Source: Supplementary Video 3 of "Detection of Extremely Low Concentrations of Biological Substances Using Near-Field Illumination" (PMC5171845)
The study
The authors build a sensor in which a target is sandwiched between an antibody on a 25 nm magnetic bead and an antibody on a 500 nm polystyrene bead. Light entering through a prism makes an evanescent field about 1 µm deep above a chip; objects in it scatter light. One magnet below the prism pulls magnetic beads towards the chip, and a second can be brought up from the side to pull them laterally.

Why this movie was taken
It tests the sensor in a dirty sample. Norovirus GII.4 virus-like particles (no cells) were added to secondary treated municipal wastewater, mixed with the bead reagent for 15 min and put in the liquid cell without washing (10 fg/ml in the legend; the text gives 20 fg/ml before mixing). Single greyscale view of the chip surface, 5x objective, full camera field about 2.5 × 2.0 mm. Bright spots are scattered light, from polystyrene beads or wastewater contaminants; magnetic beads alone are not visible. The side field comes from the top of the screen; "MF: on" marks it. A title card opens the file. Burst exposure was 300 ms; playback speed is not stated.

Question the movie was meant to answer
Do any bright spots respond when the side magnetic field is applied, and how do they compare with the other spots?

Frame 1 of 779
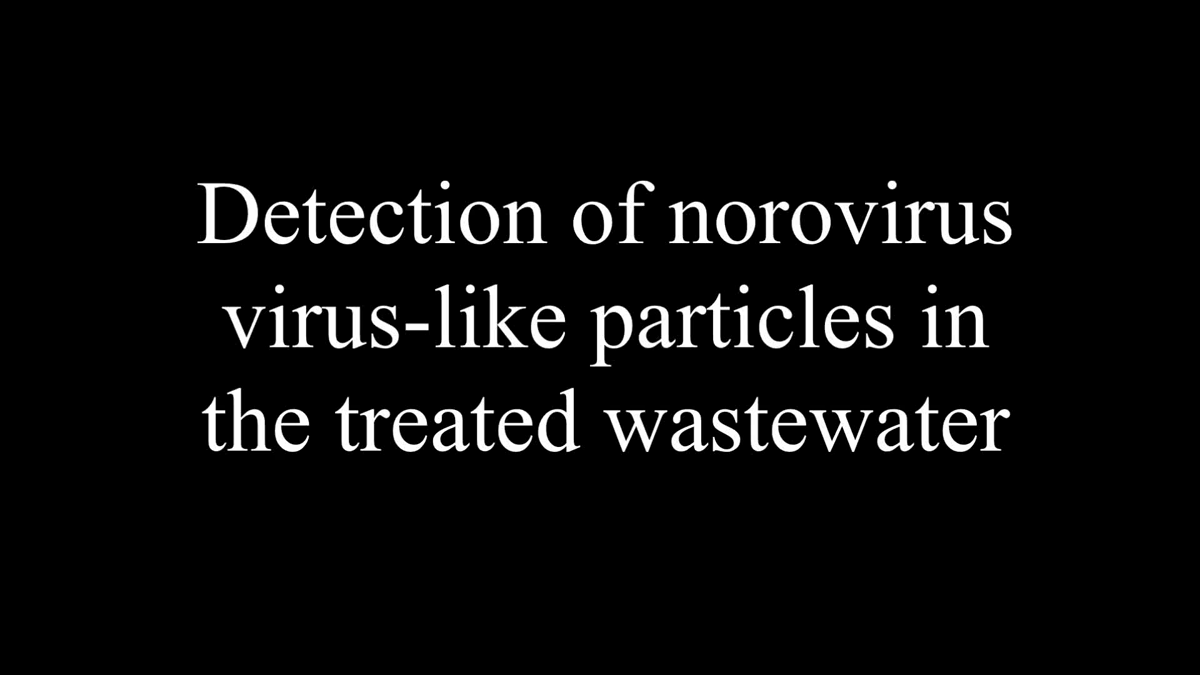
The system is an antibody sandwich built on norovirus GII.4 virus-like particles, empty capsids that carry no genome. In other work such capsids are typically shells of about 180 VP1 copies, roughly 40 nm across. That repetition lets one particle bind several antibodies at once, so it can bridge a 25 nm magnetic bead, which supplies the pull, and a 500 nm polystyrene bead, which scatters the light. At roughly 10 MDa per capsid, 10 fg/ml is only some 600 particles per ml, so complexes should be rare among free beads and wastewater debris.

The magnet below the prism should draw complexes into the evanescent field, while unbound polystyrene beads and contaminants reach it only by settling, diffusion or sticking. Brightness therefore cannot identify the virus. The experiment asks whether any scatterer also travels toward the side magnet, as a magnetically tagged one should. Such motion would report a magnetic bead attached to a scatterer; the capsid as the link is an inference, since nonspecific bridging could look the same. A complex stuck to the chip could also stay still.

This frame is only the title card, so it shows no particles yet, and the state of the sample, mixed for 15 min and unwashed, cannot be judged.

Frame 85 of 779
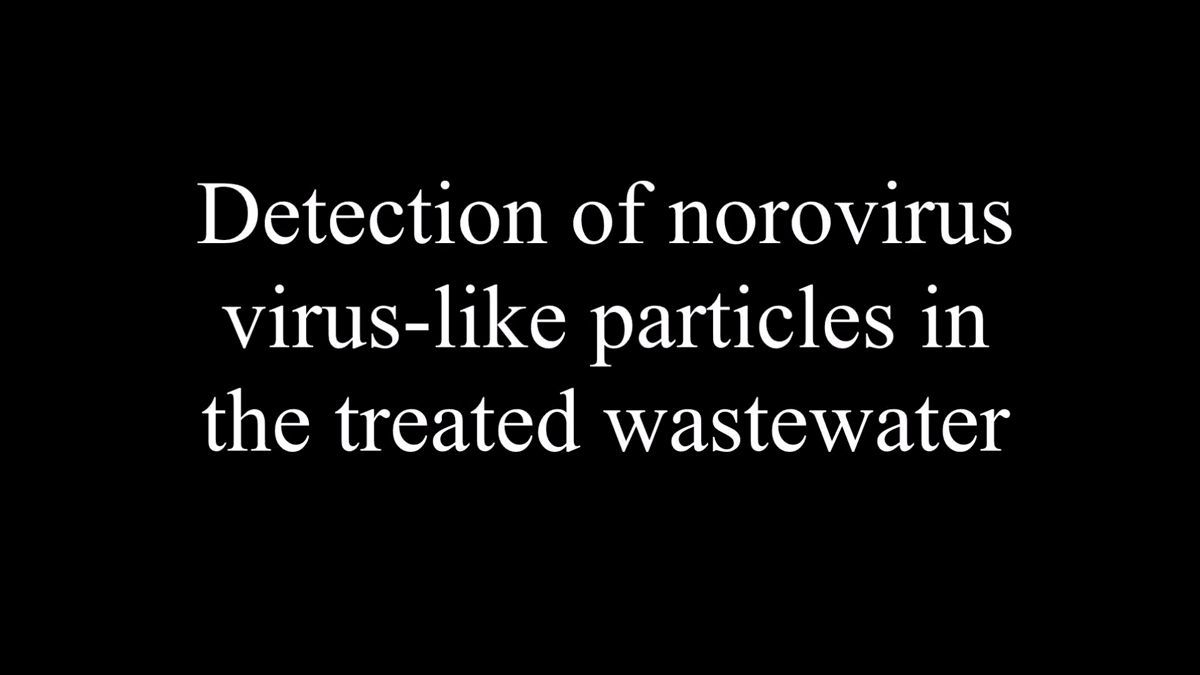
The sample is still not in view: the title card fills the whole interval, so the capsids, beads and wastewater particles have given no evidence of binding, settling or moving. These frames also should not be counted as time spent by the sample in the cell, since a title card records no part of the experiment.

When the chip appears, the scatterers' behaviour before the side field is applied will be the baseline that matters. A free 500 nm bead in water should diffuse at roughly 1 µm²/s, slower close to the chip, so Brownian motion would carry it only a few micrometres in several seconds, barely more than a pixel or two at this magnification. A sustained run toward the magnet should therefore stand out from diffusion, but bulk flow could also produce one, and neighbouring scatterers that stay put or drift differently would be the control for that.

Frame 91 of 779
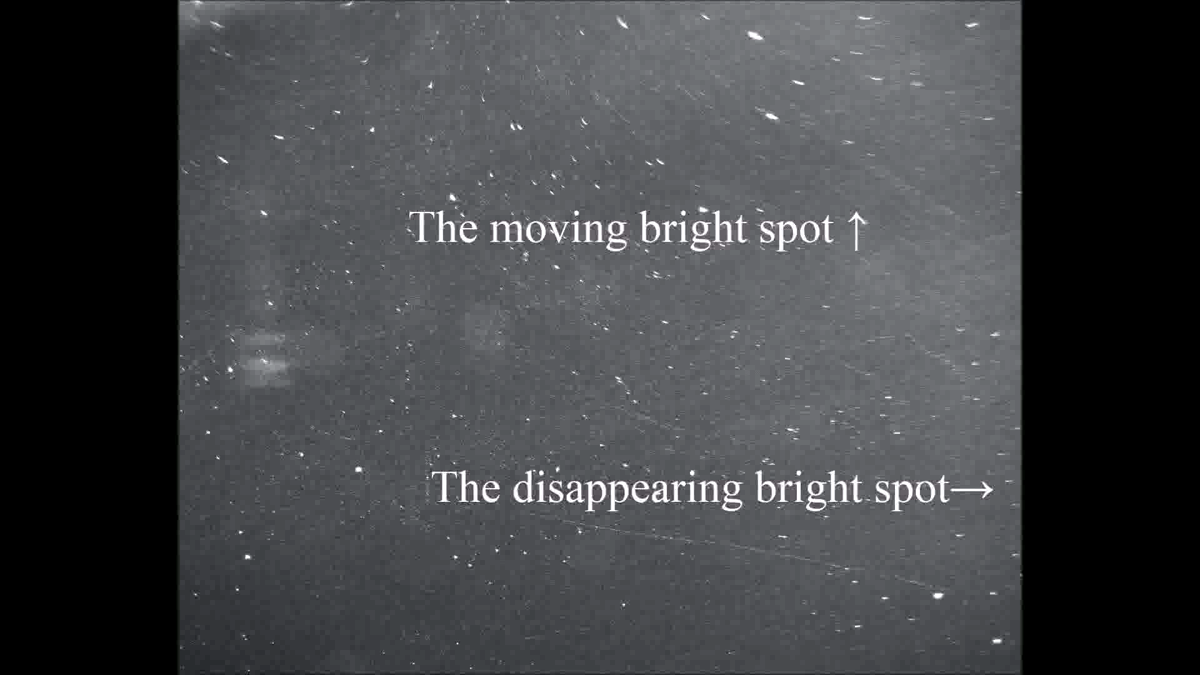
The unwashed mixture is now in view, and it holds hundreds of scatterers within about 1 µm of the chip. Few of them can be capsid complexes: at the stated dose each microlitre would contain on average less than one capsid, so even with the lower magnet collecting complexes from the liquid above, most spots are probably free polystyrene beads or wastewater contaminants. Their brightness varies widely, which fits a mix of single beads, clumps and debris, but does not tell these apart.

This view carries no field mark of either kind, so it cannot be assumed to be the state before the side pull. The streaked shapes change orientation across the field and look like off-axis lens blur, not travel.

The authors' labels point out one spot that will move and one that will disappear. The disappearing candidate is lit just beyond its arrow tip, so it sits within the evanescent layer at this moment. Nothing separate is lit beyond the moving arrow; the bright body touching that arrow may be only a neighbour. Disappearance would be the weaker evidence, since a scatterer could leave the thin evanescent layer by lifting off as well as by being pulled sideways.

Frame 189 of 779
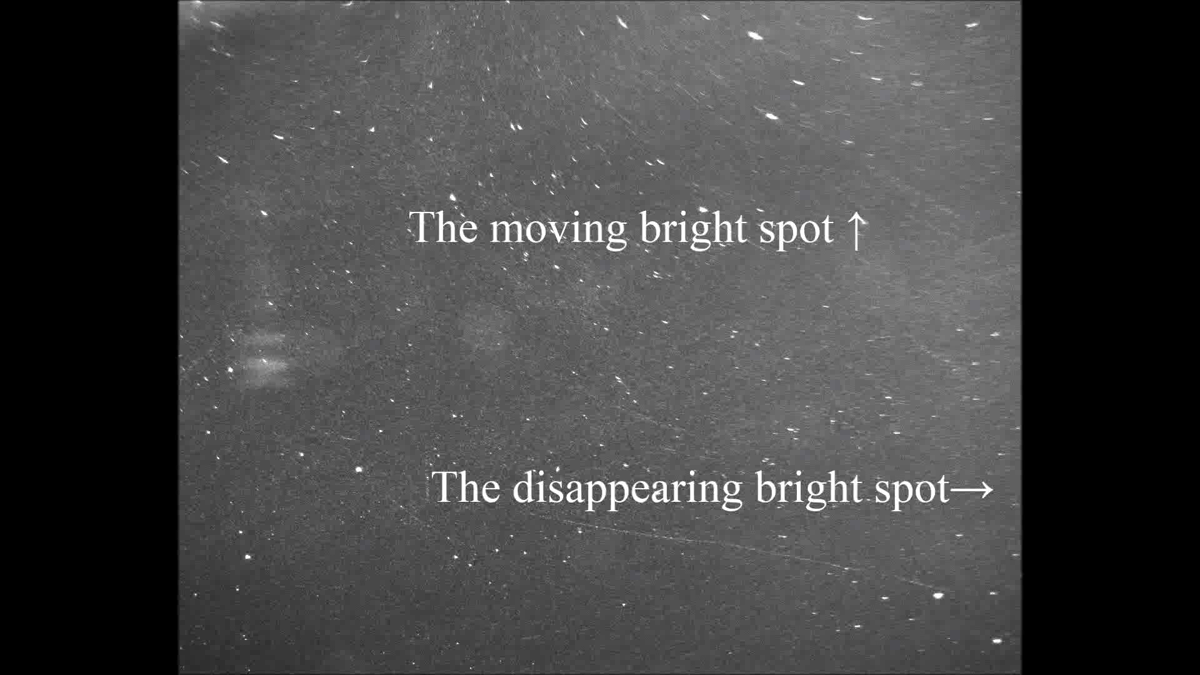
Two scatterers change while nearly all the others hold their places. The candidate beside the disappearing arrow, lit at the start, fades in place within the first few images and does not come back, as if it had risen out of the evanescent layer. Beyond the tip of the moving arrow, on chip that was dark, a body lights up around frame 137, flickers, brightens again and is lost by about frame 175. Between its sightings it shifts roughly 10 µm toward the side-magnet end.

That shift is only three or four pixels, but a 500 nm bead diffusing freely would probably cover just 1–2 µm in a second or so. A pull on a tagged scatterer would explain it, with flicker reporting changes in height above the chip. The still neighbours rule out movement of the chip or camera; they argue less strongly against flow, because many are probably stuck, perhaps by nonspecific adsorption helped by wastewater organics. Stillness does not exclude tagged but stuck complexes either.

The view carries no field mark, so neither event can yet be timed against the side magnet. The streaks keep their shape and place, which supports lens blur.

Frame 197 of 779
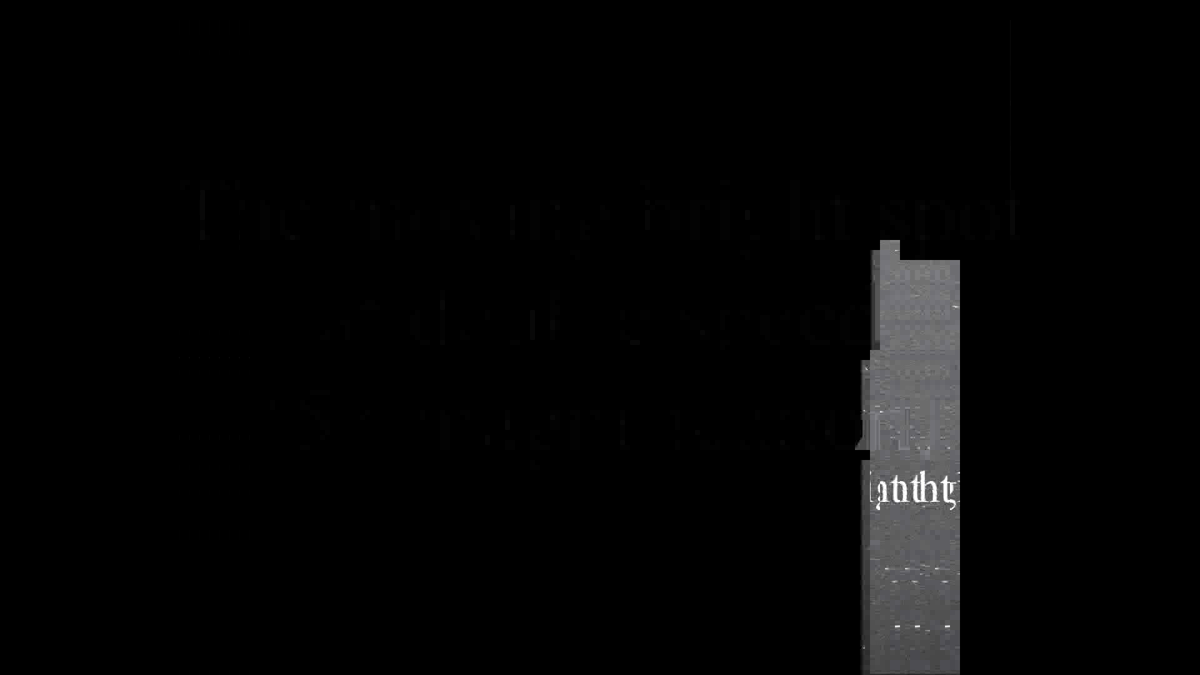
The beads and capsids show no further response here, because the full-field view of the chip gives way to another title card. The lone strip of chip with repeated spots and letters is a video-decoding fault, so the spots have not multiplied or lined up and none has been lost.

The full-field section therefore ends with two candidate responders, one that faded in place and one that lit up and shifted a few pixels, but with no field mark to time them. The faint new text appears to announce the moving spot at double speed and enlarged. If so, any travel will look faster than in the full view, and neighbouring spots in the same clip become the fairer control.

Speed would matter physically: dragging a 500 nm bead through water at 1 µm/s takes about 5 fN, and more near the chip. One 25 nm magnetic bead probably supplies little force, so a fast run might mean several on one scatterer.

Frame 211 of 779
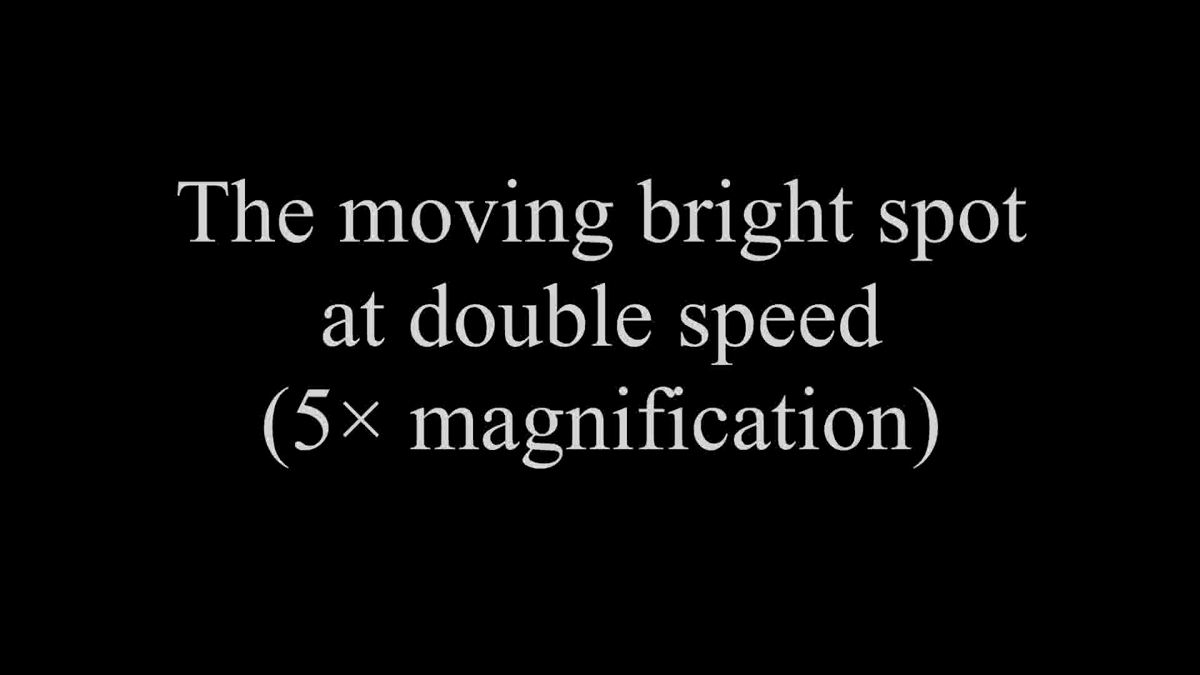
The bead and capsid sample is out of view, so this interval says nothing about binding or the magnetic response. The leftover strip of chip stays frozen and then vanishes as the title card finishes, confirming that it was a decoding fault.

The card does settle that the next clip runs at double speed and is magnified. A steady magnetic run will then cover twice the distance per second of playback, while diffusive wandering grows only about 1.4-fold, so directed travel will stand out more without the bead having moved any faster. Any speed read from the clip has to be halved, and still lacks an absolute scale because the original playback rate is unknown.

Magnification should help with the body beyond the moving arrow, whose shift in the full view was only three or four pixels. Calling it "moving" requires that the shift continue in one direction across several images while neighbours stay fixed, since a body that blinks as it changes height can seem to jump.

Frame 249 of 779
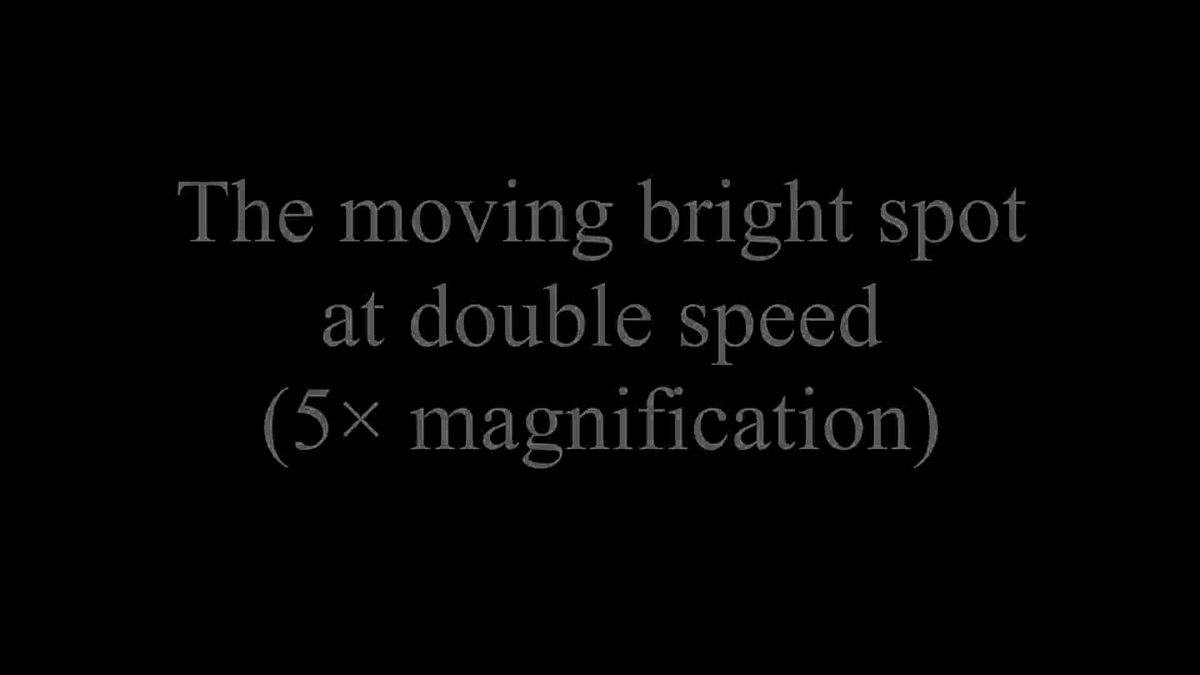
The beads and capsids are still out of view: the title card only reaches full brightness and fades, so this interval adds no evidence of binding, release or magnetic pull, and none of it is time the sample spent under the side field.

In the coming clip, when the scatterer starts to move will matter as well as its direction. A 500 nm bead in water loses its momentum in tens of nanoseconds, so a free, magnetically tagged one should follow the local force with no visible lag. A delay after "MF: on" would therefore probably mean that the magnet is still approaching or that the complex must first break weak contacts with the chip. Stop-and-go travel would suggest repeated sticking, perhaps to adsorbed wastewater organics. None of this has been seen yet.

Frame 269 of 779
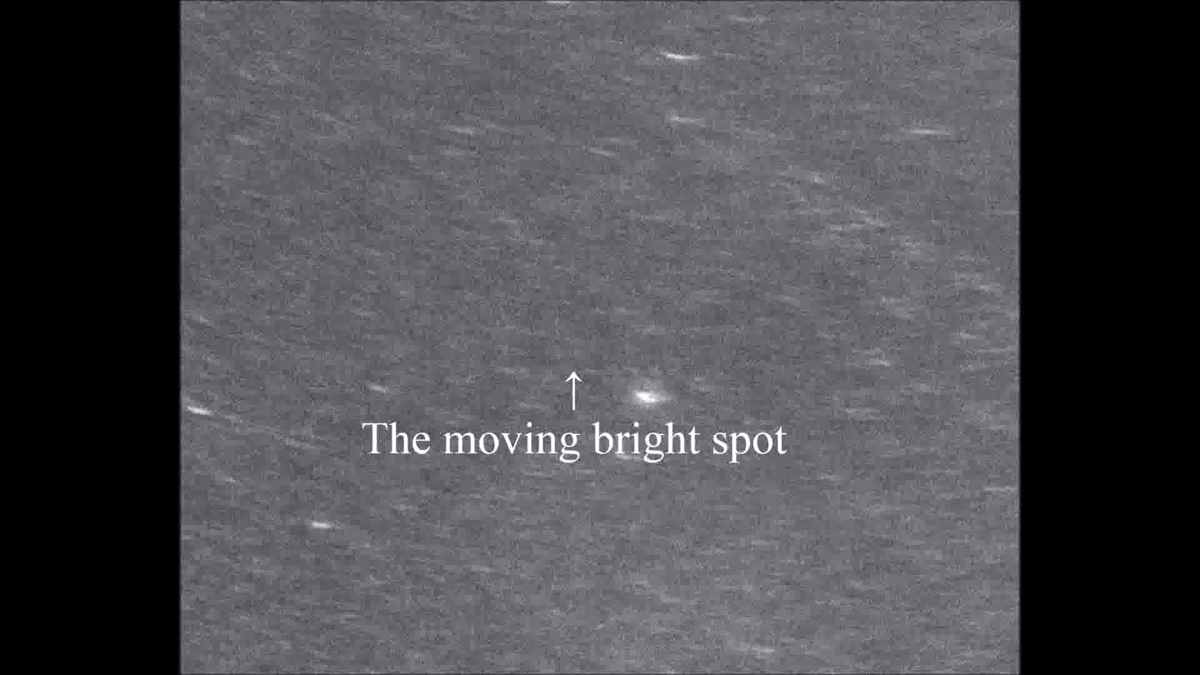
The scatterers are at rest again, now in a closer view of the chip and still without the "MF: on" mark, so this is the baseline before the side pull. Their larger, sparser images support a fivefold enlargement. If so, the view spans roughly 0.5 mm, and modest travel should be easier to see.

The authors' arrow does not point at the brightest scatterer, which lies beside its tip, and nothing clearly stands out at the tip itself. The candidate may therefore be faint, or not yet in the evanescent layer. A single 500 nm bead carrying magnetic beads could well be dimmer than a bead clump or a wastewater particle, and any scatterer dims as it sits higher above the chip. The bright neighbour, probably one of those larger bodies, is a useful fixed reference.

The interval is short and the first images look almost frozen, so this stillness does not prove adhesion.

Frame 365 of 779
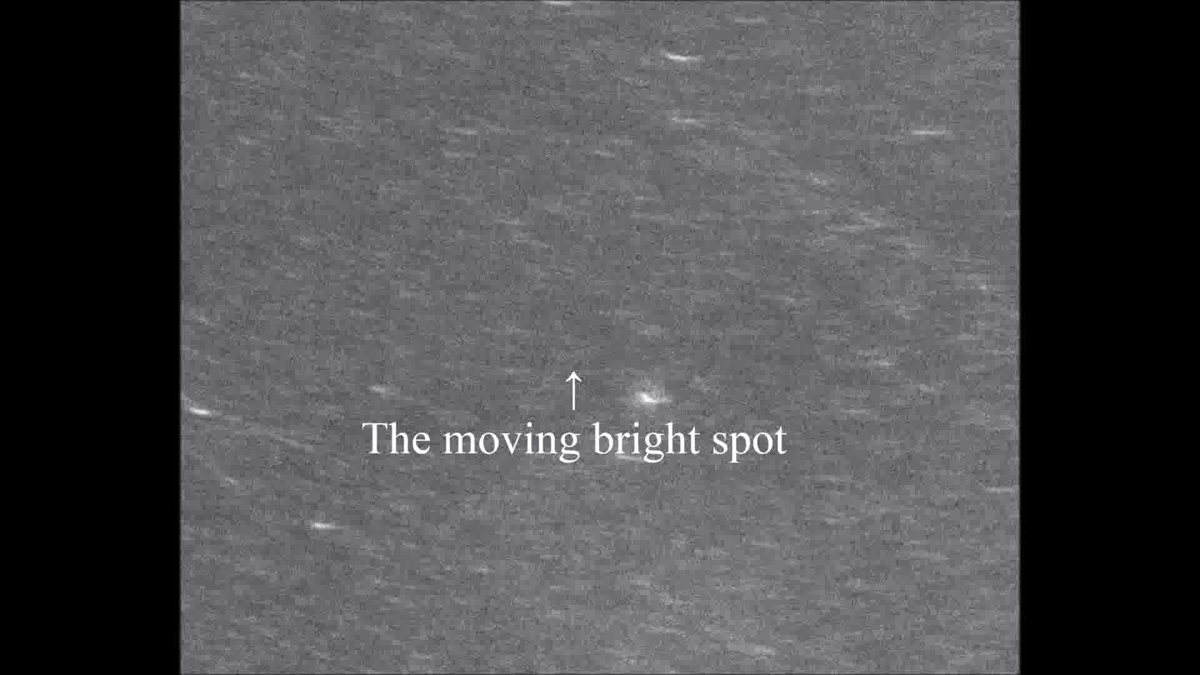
A scatterer runs toward the side-magnet end through a still field of neighbours, as a magnetically tagged one should, and then leaves the evanescent layer. A trace near the detection limit appears beyond the arrow tip from about frame 303. The body is plain by 317, flares, dims, flares twice more and fades out by about 343. At every clear sighting it is farther along: about 22 µm toward the side-magnet end between frames 317 and 341, with about 5 µm of sideways drift, or roughly 34 µm if the faint early trace is the same body. Its step averages 5–6 µm between recorded images, while fixed neighbours stay within about half a micrometre.

Diffusion would reverse direction often and should cover only 1–2 µm in a second or so. The flicker probably reports height changes in a field that fades over about 1 µm, or an uneven clump turning. The body is elongated along its path, across its neighbours' streaks, which fits motion blur.

A local current remains possible, because stuck neighbours cannot report flow. Another site well away from the arrow blinks on and off at least three times without travelling, so brightening alone is common among unmarked bodies. This clip carries no field mark, so the run cannot be timed against the magnet from it.

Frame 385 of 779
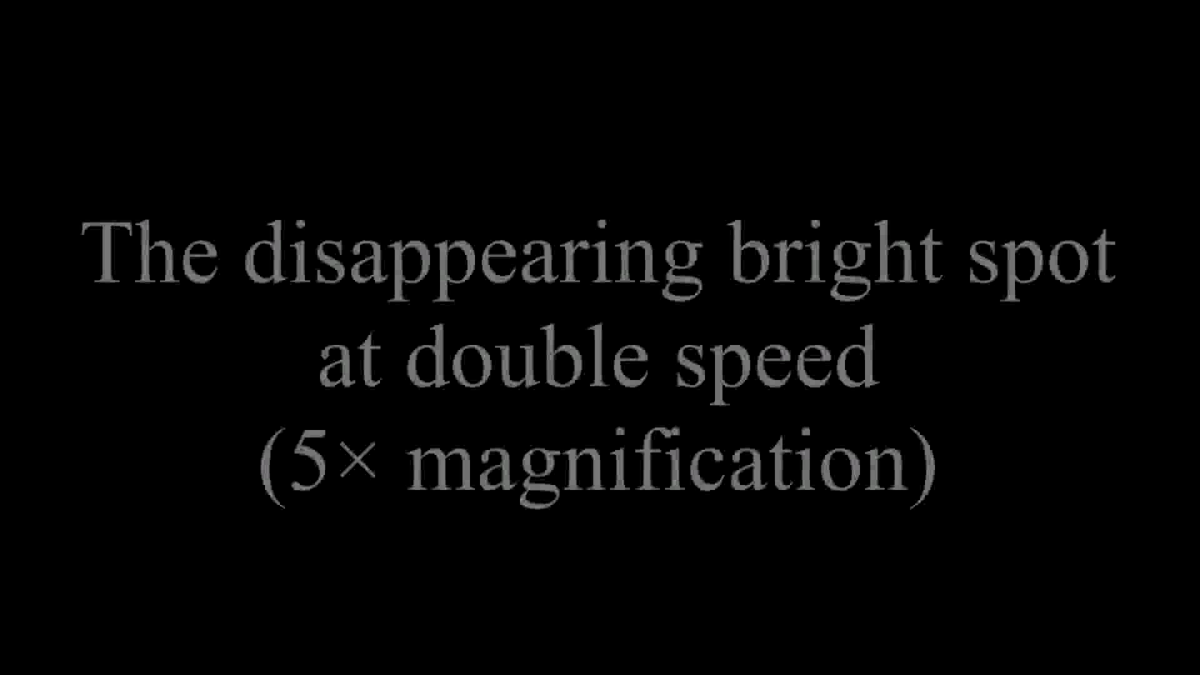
The moving body does not return: the chip along and beyond its path stays empty while the neighbouring scatterers keep their places, so it has left the evanescent layer or stays too dim to detect. The enlarged clip then ends. It showed a directed run toward the side-magnet end, but it carries no field mark, so the clip alone cannot say whether the run began with the side pull.

Just before the cut, an unmarked scatterer flares up well away from the arrow. It is not a new arrival: the same site blinked on and off several times during the run, always in one place. It sits nearly 0.2 mm from the arrow if the view spans 0.5 mm, so it is not the moving body. A bead or wastewater particle loosely held to the chip and bobbing in height would behave this way, as would an uneven clump turning.

It makes a useful contrast. Blinking in place occurs without travel, so it is the moving body's steady direction, not its flicker, that sets it apart. It also weakens brightness loss alone as a magnetic signature, and disappearance is what the next title promises.

